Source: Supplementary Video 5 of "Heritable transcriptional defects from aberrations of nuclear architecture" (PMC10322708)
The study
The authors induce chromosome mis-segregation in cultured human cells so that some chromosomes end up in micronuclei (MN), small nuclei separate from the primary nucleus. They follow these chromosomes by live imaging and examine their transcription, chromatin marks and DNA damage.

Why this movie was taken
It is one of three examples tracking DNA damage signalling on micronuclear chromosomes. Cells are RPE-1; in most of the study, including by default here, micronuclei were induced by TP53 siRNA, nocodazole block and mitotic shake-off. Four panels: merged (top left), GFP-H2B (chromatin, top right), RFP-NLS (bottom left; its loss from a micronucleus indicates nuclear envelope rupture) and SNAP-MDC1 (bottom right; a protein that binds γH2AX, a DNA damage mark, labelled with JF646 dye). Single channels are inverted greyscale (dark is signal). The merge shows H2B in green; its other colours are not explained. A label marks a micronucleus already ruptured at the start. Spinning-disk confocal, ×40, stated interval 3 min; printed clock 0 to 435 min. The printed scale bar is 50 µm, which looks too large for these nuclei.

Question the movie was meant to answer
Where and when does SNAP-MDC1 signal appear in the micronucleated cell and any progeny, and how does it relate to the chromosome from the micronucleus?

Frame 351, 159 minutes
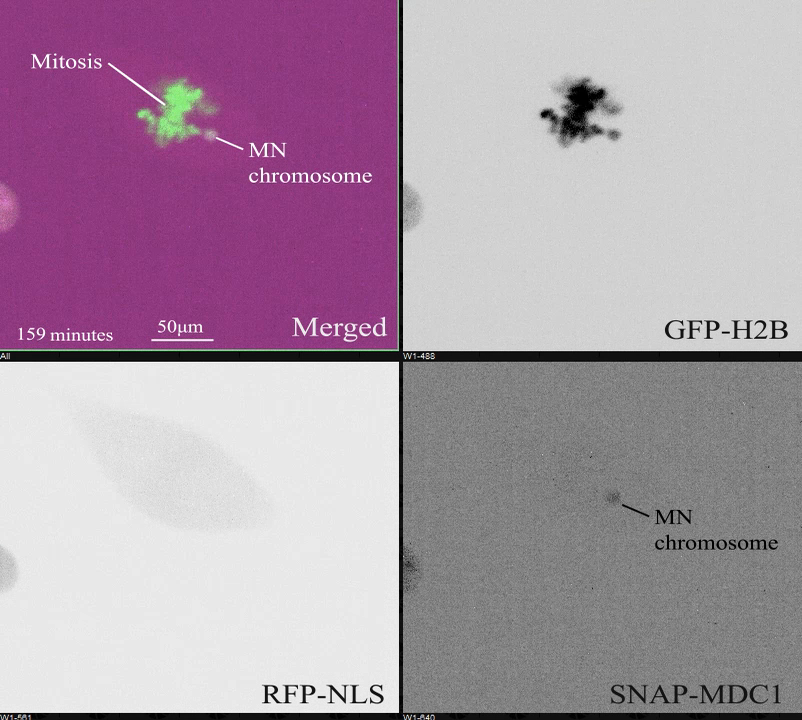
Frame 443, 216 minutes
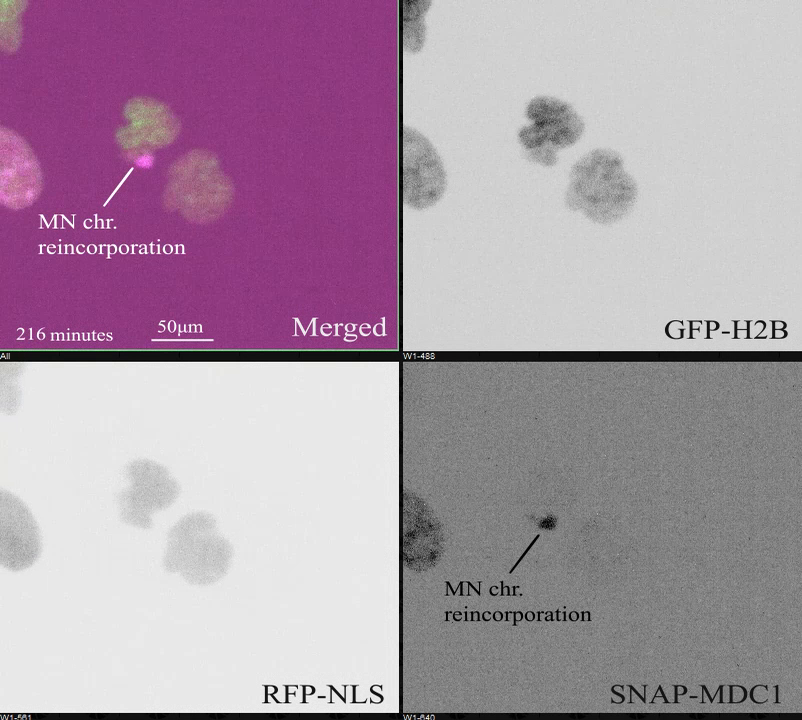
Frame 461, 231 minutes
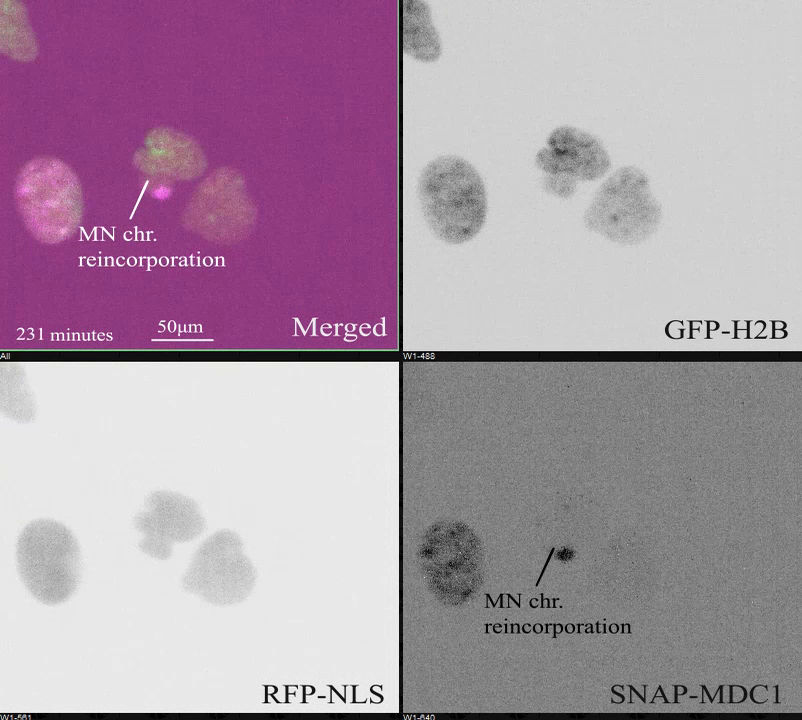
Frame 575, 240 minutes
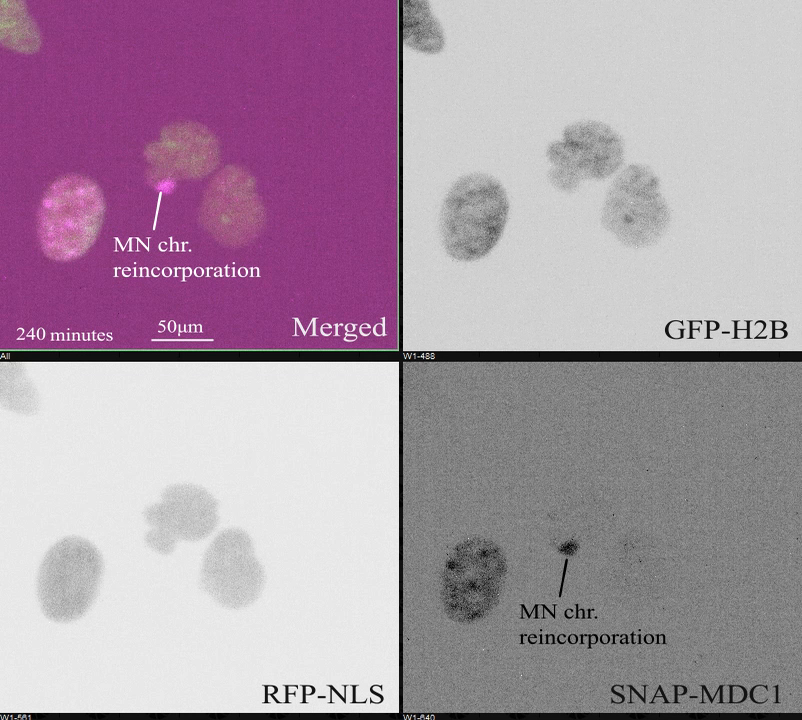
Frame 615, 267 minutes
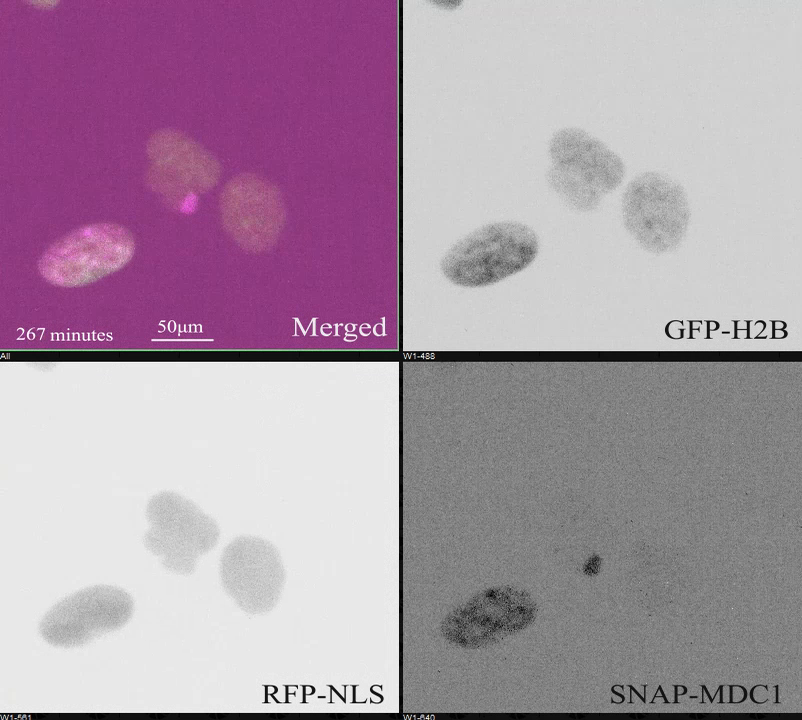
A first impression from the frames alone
The micronuclear chromosome ends up with the sister set on the opposite side of the plate. Seen: at 177 min the pale, labelled chromosome lies off the plate on the side where the set that becomes the unmarked sister will go. At 192 min the labelled MDC1 focus and pale H2B are at the edge of the other set. The midpoint between the two sets is close to the old plate position, so drift alone does not explain the change of side. Notes 6 and 20 describe one-sided inheritance but not this crossing. Inference: the chromosome was not simply swept to the nearer pole. It may have congressed late, been captured from the far pole, or carried both chromatids or clustered fragments across the plate. A spindle that rotated or tilted between 177 and 189 min is the main alternative.

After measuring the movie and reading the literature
Damaged chromosome reached the plate before changing sides
In one filmed cell, a chromosome from a burst micronucleus sat beside the dividing cell's chromosome plate, came to the edge of the plate within minutes of the split, and its damage-marked part was then inherited by the daughter on the other side.

What cannot be tested comes first: there are no kinetochore or spindle labels and no z-stacks, and the crossing was counted in 1 cell here and 0 of 2 other testable movies.

The first reader compared two stills and saw the micronuclear chromosome right of the plate at 177 min and with the left set at 192 min. Both positions are real. The file also holds the original images in between.

I measured position along the spindle axis, inferred as the normal to the plate and then the line joining the two sets. Through frames 357-375 the pale H2B body lies 32-33 px right of the plate centre, outside a half-width of about 16 px. In frame 381 it has merged with the plate's lower edge, and pale H2B and MDC1 stay there in frames 385 and 389. In early anaphase (frame 395) the chromosome is left of the midzone and then travels with the left set. The axis stays between 8 and 23 degrees, so in-plane rotation did not swap the sides.

A re-test narrowed this. With the axis varied from 8 to 24 degrees, MDC1 lies at +9 to +18 px in frame 381, +5 to +13 in 385 and +1 to +9 in 389. The focus was therefore at or near the plate but probably still slightly right of centre, and crossed the midline at about anaphase onset. My earlier value of -1 to -2 px at frame 389 is not robust. The window-free H2B check failed because neighbouring chromatin entered the measure.

What is seen is late arrival at the plate edge, then departure to the other side. That fits the reader's first suggestion. Capture from the far pole, and carriage of both chromatids or clustered fragments, are untested. A weak, patchy MDC1 signal in the other set (10-21 levels versus 30-80) means a dim sister there is not excluded.

In Video 6 the chromosome stays off the plate on one side and joins the near set, which shows that the method detects a chromosome that keeps its side. In Video 4 it sits at the plate edge and goes to one daughter without clear crossing.

The paper shows a plate-edge chromosome in Extended Data Fig. 9c and a one-daughter model in Extended Data Fig. 13, but the passages I read do not discuss the route. In RPE-1 cells, most micronuclear chromatids misalign and those that align are still shared unequally (PMC6051344); PtK1 cells give similar cases (PMC6505630). This is one clear example of known behaviour.

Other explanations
1. Spindle rotation or tilt: the in-plane axis varies by about 15 degrees and the plate stays thin and edge-on, which cannot swap sides; out-of-plane motion is untested without z; about 4%. 2. Different object at f375, or passage in front of or behind the plate rim rather than into it: pale H2B and MDC1 leave the right as both appear at the lower edge, but the focus is dimmest exactly there and there is no z; about 13%. 3. Drift: distances are plate-relative, midpoint drift about 8 px from f375 to f395 against a 43-46 px change; about 3%. 4. Overlapping alternative, not excluded by these data: two sisters split 1:1 and only one stayed bright. The right set has a weak, patchy MDC1 peak of 10-21 levels against 30-80 on the left, f399-f409, and pale chromatin there is hidden by saturated H2B; about 20%. This would leave the late arrival intact but remove one-sided inheritance of DNA.

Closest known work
Nearest: PMC6051344 (opened, passages): photoconverted MN chromatids in RPE-1; 77.3% misaligned, and those that did align were still not equally segregated. Same cell type and outcome. Left as new: only the recorded sequence in one cell, off-plate on one side, then plate edge, then the other side; no such side comparison appeared in the passages read. PMC6505630 (opened, passages): PtK1 MN chromosomes can align and send both sisters to one daughter, or never align. Differs: intact MN, other species. PMC10307639 (opened, passages): fragments from ruptured MN cluster and go to one daughter through CIP2A-TOPBP1; that mechanism is untested here. PMC6679434 (opened, passages): HeLa MN with kinetochores may rejoin the main nucleus, those without fail to reach the plate. PMC5372006 (not opened, abstract): congression does not require bi-orientation.

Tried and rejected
Rotation, drift and spliced frames do not account for the change of side. Inconclusive or failed: H2B mass test for one versus two chromatids (main sets saturate, the f395 disc includes neighbouring signal); window-free H2B position and label-masked MDC1 at the bright foci; Video 4 tracking after frame 513 (locked on to arrows and text). In Video 6 one tracked value (f457) jumped to +36 at the wrong part of the set; the visible focus is unchanged. Literature search on side predicting inheritance found nothing direct, from a limited word search.

